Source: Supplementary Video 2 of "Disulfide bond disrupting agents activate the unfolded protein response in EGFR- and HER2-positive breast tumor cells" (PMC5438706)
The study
The authors test disulfide bond disrupting agents (DDAs), compounds such as RBF3 aimed at breast cancer cells with high EGFR or HER2, and also examine their effects on other cell types.

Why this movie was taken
Cardiotoxicity is a known side effect of the HER2 antibody Trastuzumab, so RBF3 was tried on cultured cardiomyocytes differentiated from human induced pluripotent stem cells with a commercial kit. The three videos of the set were captured after 24 hours with vehicle, 5 µM RBF3 or 20 µM RBF3; this one is probably 5 µM, but that is unsure. It is a single panel of transmitted-light microscopy with no fluorescent marker, so colours report no molecule. The logo at lower left is from screen-recording software. Frame interval, playback speed and scale are not given, and no clock is printed.

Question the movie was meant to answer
What do the cardiomyocytes look like after this treatment, and what movement, if any, do they show?

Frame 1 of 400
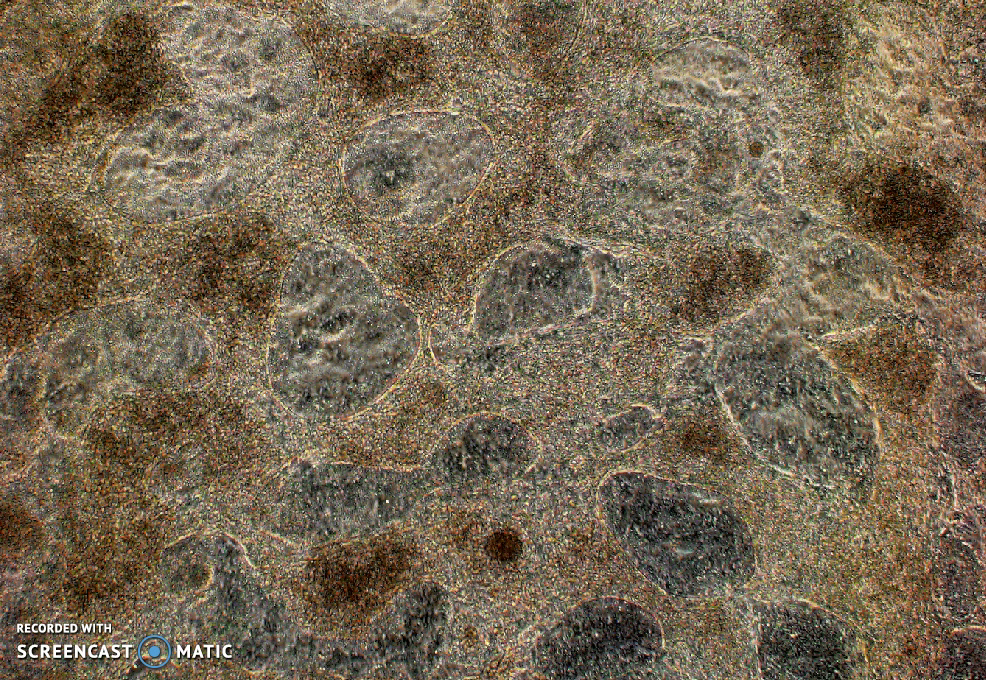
These cardiomyocytes, differentiated from human iPSCs, have built a continuous, multicellular tissue rather than lying as separate cells. Grainy, densely packed cells form broad interconnecting bands, thickening into darker mounds where cells probably pile up and block more light. Between the bands lie rounded windows with smooth, sharp rims. Their wrinkled floors suggest a thinner cell layer or bare matrix, and the curved rims fit a sheet pulling on its own edges, though one frame cannot measure tension.

In such cultures, spontaneous depolarization opens L-type calcium channels, the entering calcium releases more from the sarcoplasmic reticulum, and sarcomeres shorten. Gap junctions pass the excitation from cell to cell, so a connected sheet can beat together. Cardiomyocytes also rely on neuregulin signalling through HER2/HER4 for survival and stress resistance, which helps explain trastuzumab's cardiotoxicity. The experiment asks whether RBF3, which disrupts disulfide bonds and targets cells with high EGFR or HER2, also harms heart muscle.

After 24 hours of treatment, probably 5 µM, the network is still attached and largely continuous, without widespread rounding or detachment, so gross collapse has not occurred. Individual cell health is not resolved at this scale, and contraction can be judged only from later frames.

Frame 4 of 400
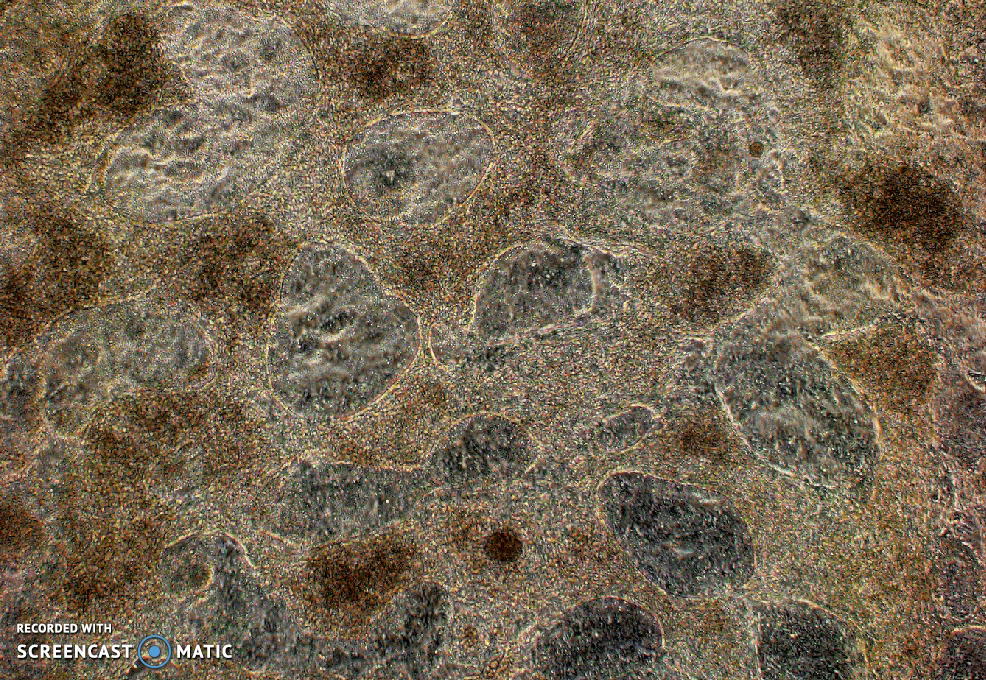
The cardiomyocyte sheet is already contracting, but only in places. Over these three frame steps, the central band above the little window slides along its own length by up to about 3% of the round clump's width, and parts of the upper-left and upper-right bands shift too. The floors of the large windows stay put, and the tissue beyond the dark-floored window at the lower right hardly moves. A shift of the whole picture would carry the floors along, so this is probably local shortening of coupled myocytes, with thinner or non-contractile material left behind.

The stroke is small and close to the grain by eye. In a myocyte, calcium entering through L-type channels releases more from the sarcoplasmic reticulum, and cross-bridges then shorten the sarcomeres. That one part moves while another rests suggests the sheet does not shorten all at once, though three steps cannot show a full beat. The tissue remains attached and continuous, as before.

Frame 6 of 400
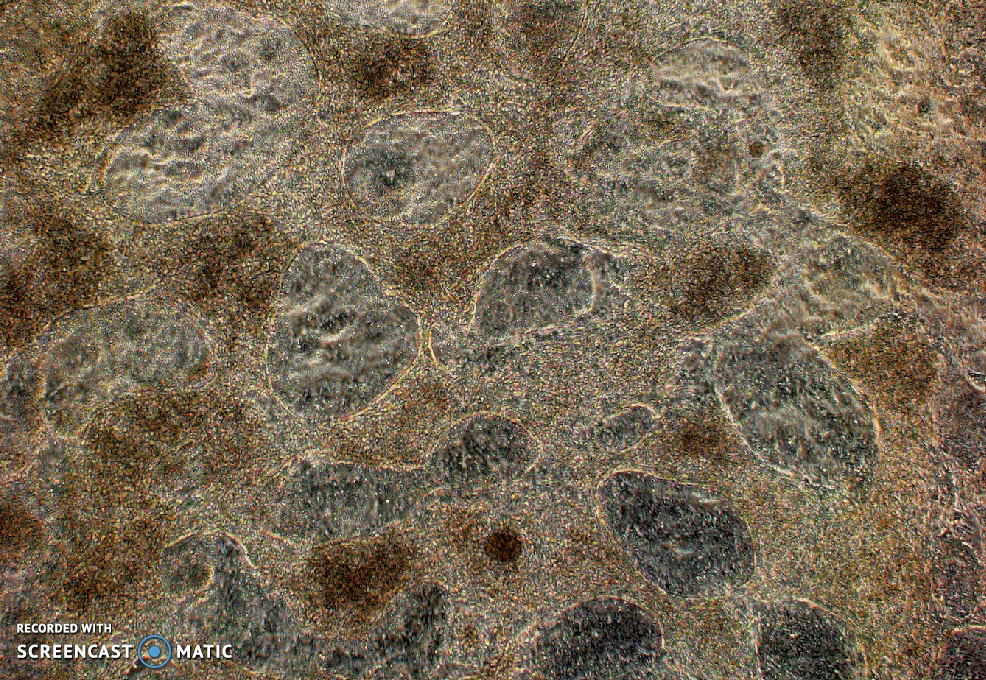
The lower-right band of the cardiomyocyte sheet contracts abruptly. Between one frame and the next, the tissue beyond the dark-floored window is pulled back toward the window and the sheet's centre by about 4 to 5% of the round clump's width, and the band between narrows. The mound near the centre and the wedge beside the oval window shift in the same step, while the round clump and the window floors stay nearly still.

So sudden a pull fits many coupled myocytes releasing calcium almost together. It follows the movement of the central band in the previous note, so shortening probably passes from the centre toward the lower right rather than striking the whole sheet at once. Tissue that moves without shortening may simply be dragged by its neighbours. A beat is therefore present after the treatment, but its real speed is unknown because the frame interval is not given.

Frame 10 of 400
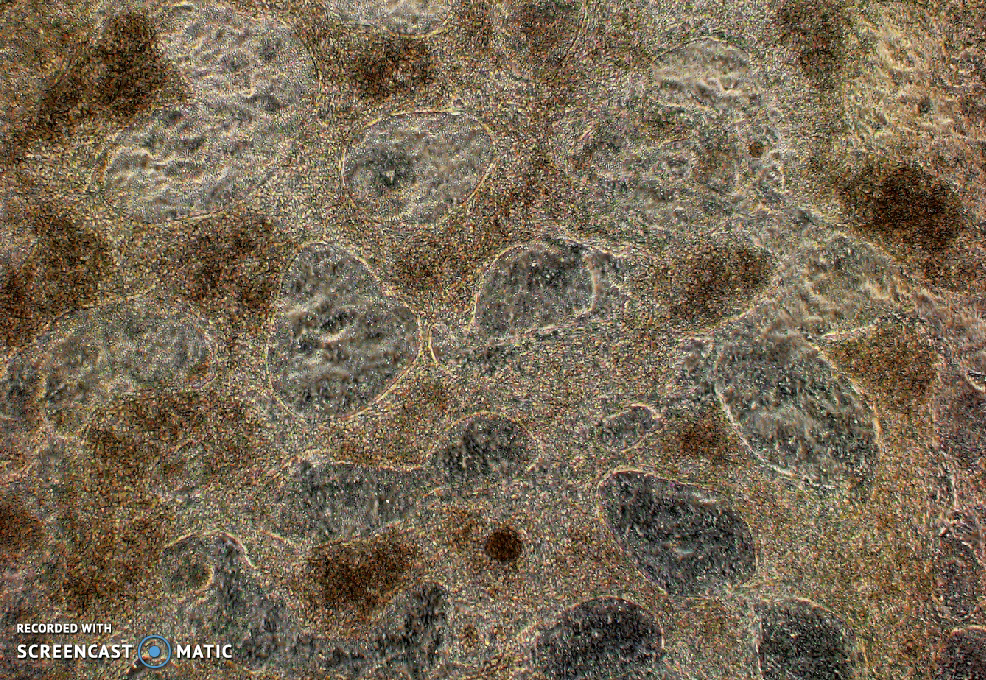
The lower-right band is relaxing, while tissue along the culture's right side takes its turn. The far rim of the dark-floored window moves back outward by about 2% of the round clump's width, undoing the earlier pull, and the wedge beside the oval window slides back along the right edge by a similar amount. The window floors still do not move, so neither refocusing nor a drift of the dish explains it.

This is the second half of a local beat: calcium is pumped back into the sarcoplasmic reticulum, cross-bridges let go, and the stretched sheet recoils. Relaxation takes several frames here, whereas the pull took about one, as expected if calcium release is faster than its removal. Part of the outward movement may be active, because myocytes nearer the right edge could be shortening now and drawing the relaxing band toward them. Neighbouring regions therefore seem to pull one after another.

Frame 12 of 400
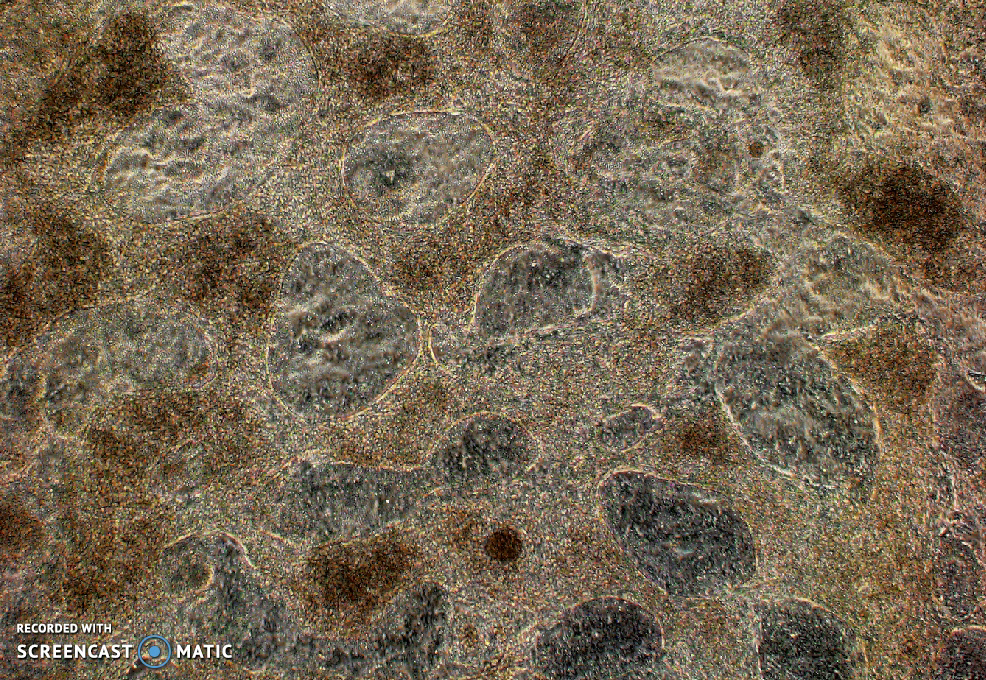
Most of the cardiomyocyte sheet is between strokes. The lower-right band drifts outward a little further, finishing its relaxation, while the central mound, the round clump and the oval window's rim move by no more than a fraction of a percent of the field. The recoil around the dark-floored window has thus continued rather than stopped.

One place is already starting again: the narrow band at the top of the culture, between the upper windows, shifts clearly over these two steps. In a coupled sheet, a region that shortens while others rest could be nearer to where excitation arises, but it could also be the next stop of a wave already under way; motion alone cannot tell. The quiet elsewhere is what low cytosolic calcium and detached cross-bridges would give between beats. The tissue stays attached and its bands remain joined.

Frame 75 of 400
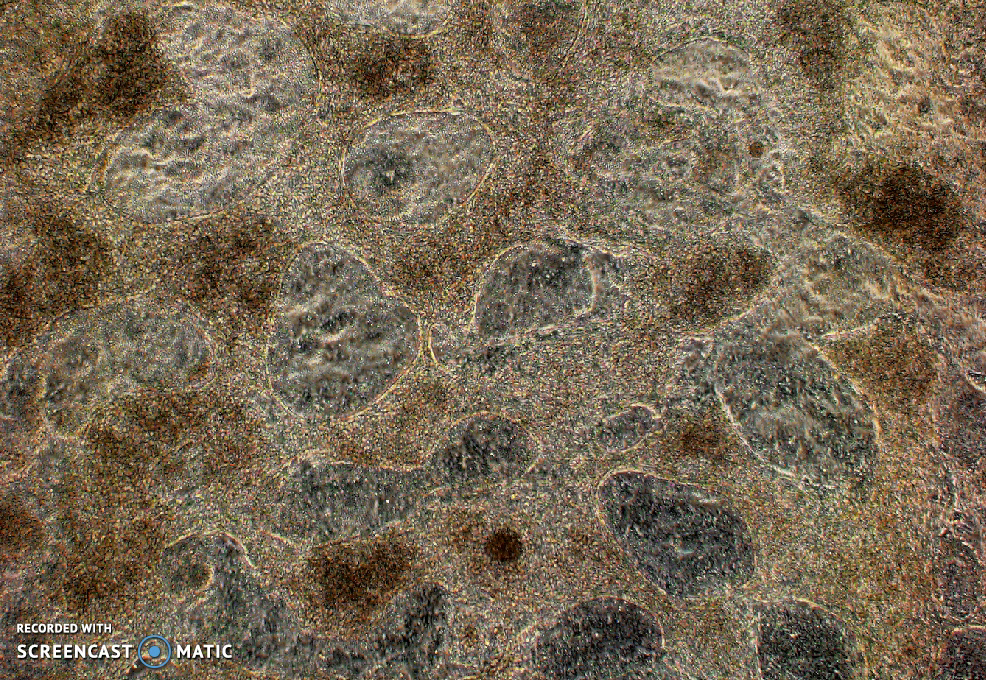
The cardiomyocyte sheet is beating regularly, and its lower-middle part has joined in strongly. The bands complete about five beats in this stretch. From about frame 41 the round clump and the tissue around the little window, which had moved little, swing back and forth with every beat by about 5 to 6% of the clump's width, first toward the centre and then back toward the dark-floored window. The floors of the large windows barely move, so this is local tissue movement and not vibration or focus flutter.

The beat interval lengthens at the same time, from about 12 to 13 frames to about 14. Perhaps the longer rest lets the strip beside the dark-floored window recover and be excited each time, or perhaps the leading region has changed; the movie cannot decide. The two-way swing suggests that the central band pulls the clump one way and the strip by the window pulls it back. Contractile function survives the treatment here, with the bands still joined.

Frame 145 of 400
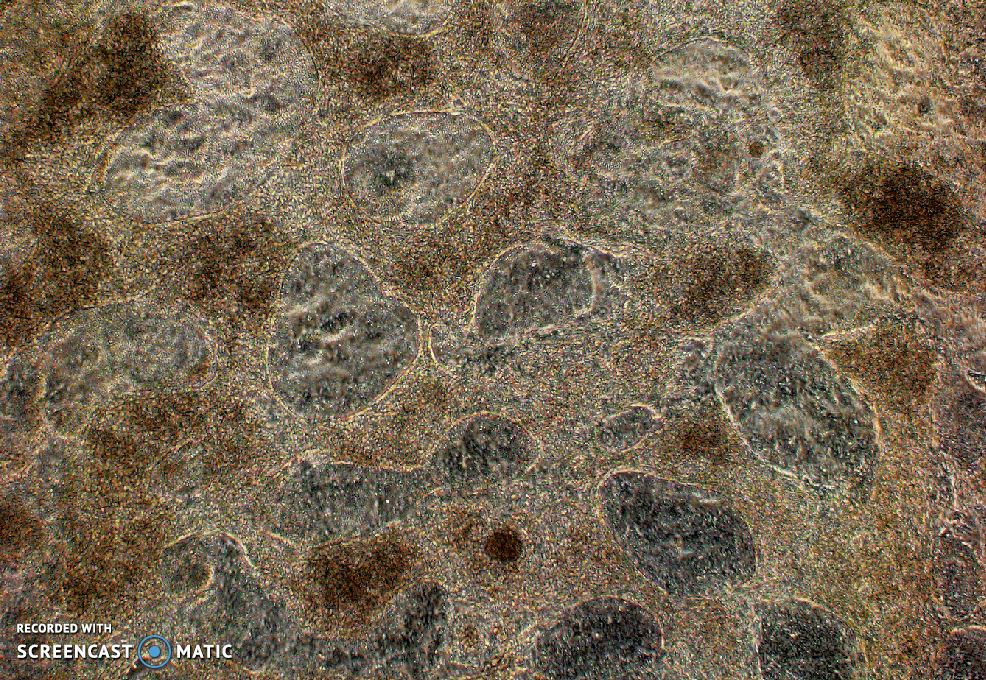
The cardiomyocyte sheet keeps beating, but its lower-middle part has dropped out of step. The round clump and the little window's surroundings swing strongly until about frame 95, weaken over the next beat or two, and by about frame 110 make less than half their former stroke. The upper-left band, the central mound and the lower-right band go on beating throughout, so this is a local change and not a failure of the whole sheet. The rims I see slightly displaced are simply at one moment of their own cycle.

The beat interval shortens again to about 12.7 frames as the strong strokes fade. Tissue that conducts poorly or recovers slowly could fail when beats come faster, which would fit this pairing; a shift of the leading region is another explanation. The remaining small movement there may be passive tugging by neighbours. No window tears open and the bands stay joined, as expected if cadherin junctions and integrin anchorage hold through repeated loading.

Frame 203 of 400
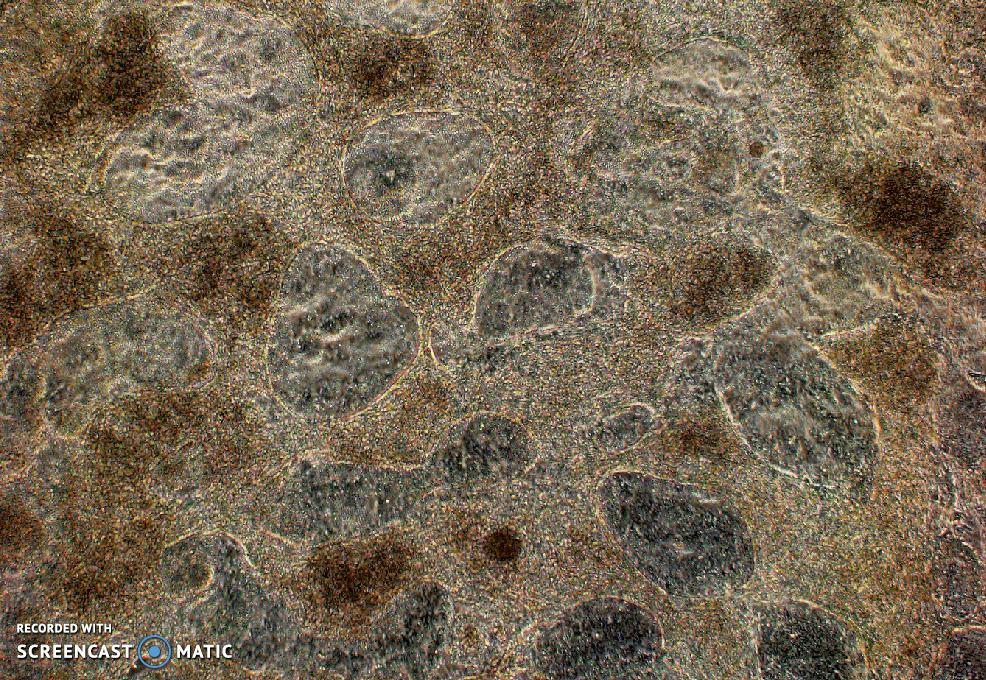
The lower-middle part of the cardiomyocyte sheet has resumed strong beating. From about frame 183 to 188 the round clump and the rims around the little window swing again by about 6% of the clump's width per beat, much as in the earlier strong spell, and the beat interval lengthens once more to about 14 frames. At frame 203 the little window's rims lie farther in because this tissue is at the pulled end of its stroke, toward the centre.

For several beats before the change, the clump crept slowly in that same direction, as if the strip between it and the dark-floored window were being stretched without pulling back. The strip may have been skipping contractions and then recovered when beats came less often, but neither calcium nor voltage is shown. The rest of the sheet beats through both states and returns to the same resting shape, so no lasting contracture, such as calcium overload can cause, is seen.

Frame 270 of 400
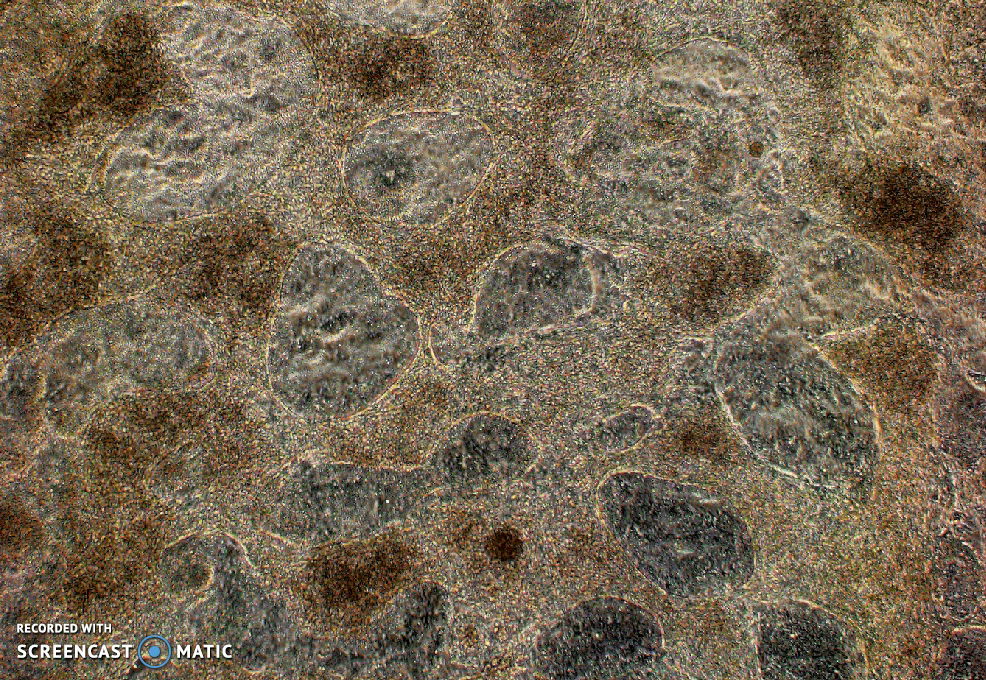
The cardiomyocyte sheet beats on while its lower-middle part falls weak a second time. The round clump and the little window's rims make full strokes until about frame 240 and then fade over about two beats, so by frame 270 they move by less than half as much. The lower-right, central and upper-left bands keep their stroke. The rims lie farther out than at frame 203, and the clump has moved with them by about 3% of its width, because the tissue is no longer at the pulled end of a strong beat.

The interval between beats shortens from about 14 frames to about 13 as the strokes fade, as it did the first time. That the pairing repeats makes a link between beat interval and local recruitment more likely than chance, though which one drives the other is not shown. Coupled heart cells that recover slowly, or are joined by few gap junctions, would be candidates. The windows and bands hold their outlines, without progressive cell loss.

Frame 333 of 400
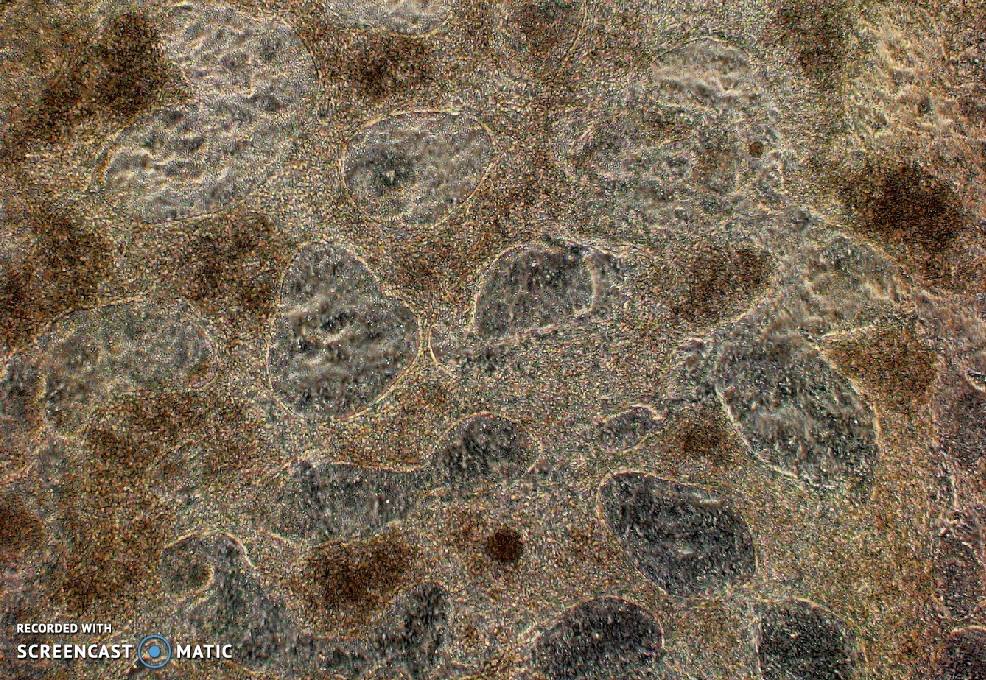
The lower-middle part of the cardiomyocyte sheet has been recruited a third time. After a weak spell of several beats, the round clump and the little window's surroundings resume full strokes at about frames 316 to 323. At frame 333 the far tip of the little window lies clearly farther out than at frame 270, by about 3% of the clump's width, and the clump has moved the same way, because the strip beside the dark-floored window has just pulled them back. The other bands beat through the whole stretch.

The strong spells return after roughly 135 to 145 frames, that is, about ten or eleven beats, so the tissue seems to alternate between two patterns of spread. Two competing leading regions or a slow cycle of recovery could do this; motion alone cannot separate them.

The bands remain joined and attached under this repeated loading. Integrins, like EGFR and HER2, have extracellular domains that depend on disulfide bonds, so any disruption has probably not been broad enough to release the sheet, although subtler receptor damage would not show here.

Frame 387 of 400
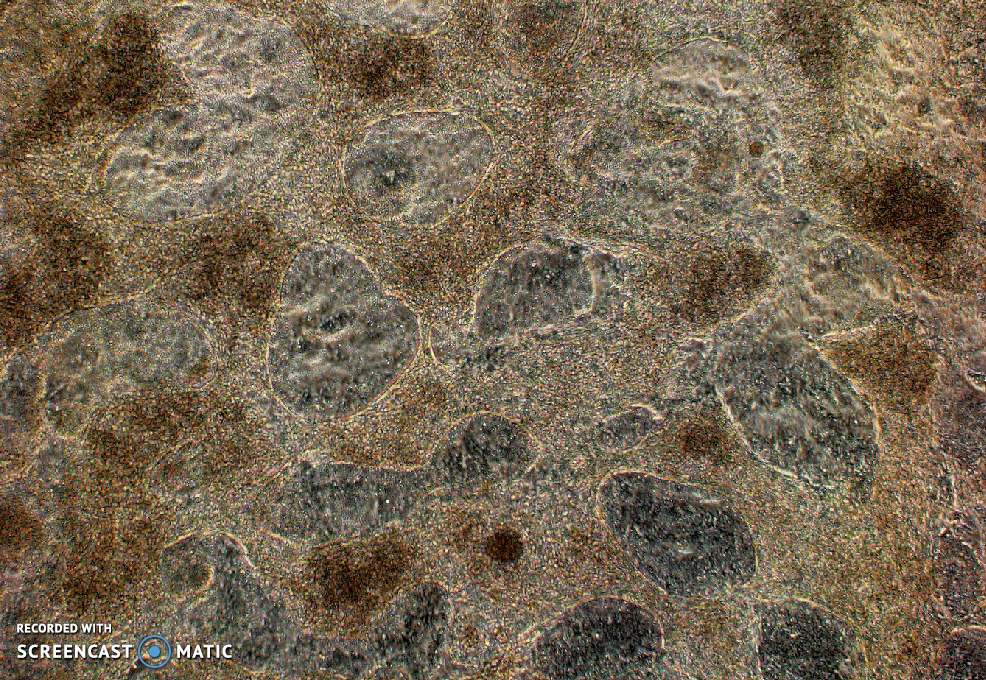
The cardiomyocyte sheet is still beating strongly as the recording nears its end. Four beats pass in this stretch, with the round clump swinging by about 6% of its width each time and the central, upper-left and lower-right bands keeping their earlier strokes. Frames 333 and 387 look alike because both fall at nearly the same moment of the cycle, not because the tissue has stopped.

The beat interval stays at about 14 frames, as in the earlier strong spells. The floors of the large windows scarcely move, so they probably hold little contracting muscle, and the densest mounds move less than the bands, perhaps because they are stiffer or pulled evenly from all sides. Myocytes on a stiff dish also develop tension that never appears as shortening, so these strokes do not measure force. The movie supports preserved attachment and rhythmic contraction after treatment, but alone it cannot say whether rate or force is normal.

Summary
These iPSC-derived cardiomyocytes form a connected sheet that beats regularly, about 29 times by frame 387, at intervals of 12 to 14 frames (mean 13.3). In a beat, depolarization admits calcium, the sarcoplasmic reticulum releases more, sarcomeres shorten, and relaxation follows as calcium is cleared. The bands move by about 2 to 6% of the round clump's width while the floors of the large windows barely move, so this is tissue movement and not vibration or a whole-image artefact. The regions do not shorten together: in each cycle shortening appears in the upper-left bands, then the centre, then the lower right and right edge. The lower-middle tissue around the round clump and little window beats strongly only in spells, from about frames 41 to 95, 185 to 245, and 320 to the end, and weakly in between. The rest of the sheet beats throughout. Bands, mounds and attachment stay the same from frames 1 to 387; the last frames of the file repeat one picture, so their stillness is not an arrest.

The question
The movie answers it in large part. After treatment, probably 5 µM RBF3, the cardiomyocytes remain an attached, joined sheet of bands, dense mounds and thin-floored windows, without widespread rounding or new gaps, and they contract rhythmically to the end. The authors' caption also calls these cells beating. The companion vehicle movie and the one probably at 20 µM show attached, beating sheets too. Counted in frames, the main rhythms are about 14 to 16 per beat in the vehicle culture, 13 here and about 18 to 23 in the last. Strokes here are less than half as large as in either of the others. Because the stroke does not fall steadily with dose, and each dose is one field, neither difference can be assigned to RBF3. Frame interval, scale and force are missing, so normal rate and strength are not established.

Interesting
1. Strong spells in the lower-middle tissue come with longer beat intervals (about 14 frames) and weak spells with shorter ones (about 12.5 to 13), three times over. Slow recovery or poor coupling there could make it fail at the faster rhythm, or the leading region could alternate. I am sure of the pattern, unsure of the cause. Voltage or calcium mapping with pacing at both intervals would test it.

2. Shortening in different regions is spread across most of the cycle. It may be a slow or circulating wave; reentry occurs in neonatal rat heart-cell monolayers [PMC4452796]. But in human iPSC-derived sheets contraction can start at several sites and need not follow the order of excitation [PMC7511828], and passive stretch confuses the order further. Confidence in a circulating wave is low. Optical mapping would tell.

3. Window floors barely move and the densest mounds move less than the bands, whereas the small round clump is carried along with one of the largest strokes. Floors may lack muscle, and mounds may be stiff or evenly pulled. Troponin T staining and traction-force microscopy could separate these.

4. A bright border below the wedge dims slowly over the first half, and brief spots cross the window floor near frames 236 and 355. Rim remodelling and mobile cells are possible, but focus drift and floating debris are at least as likely. Confidence is low.

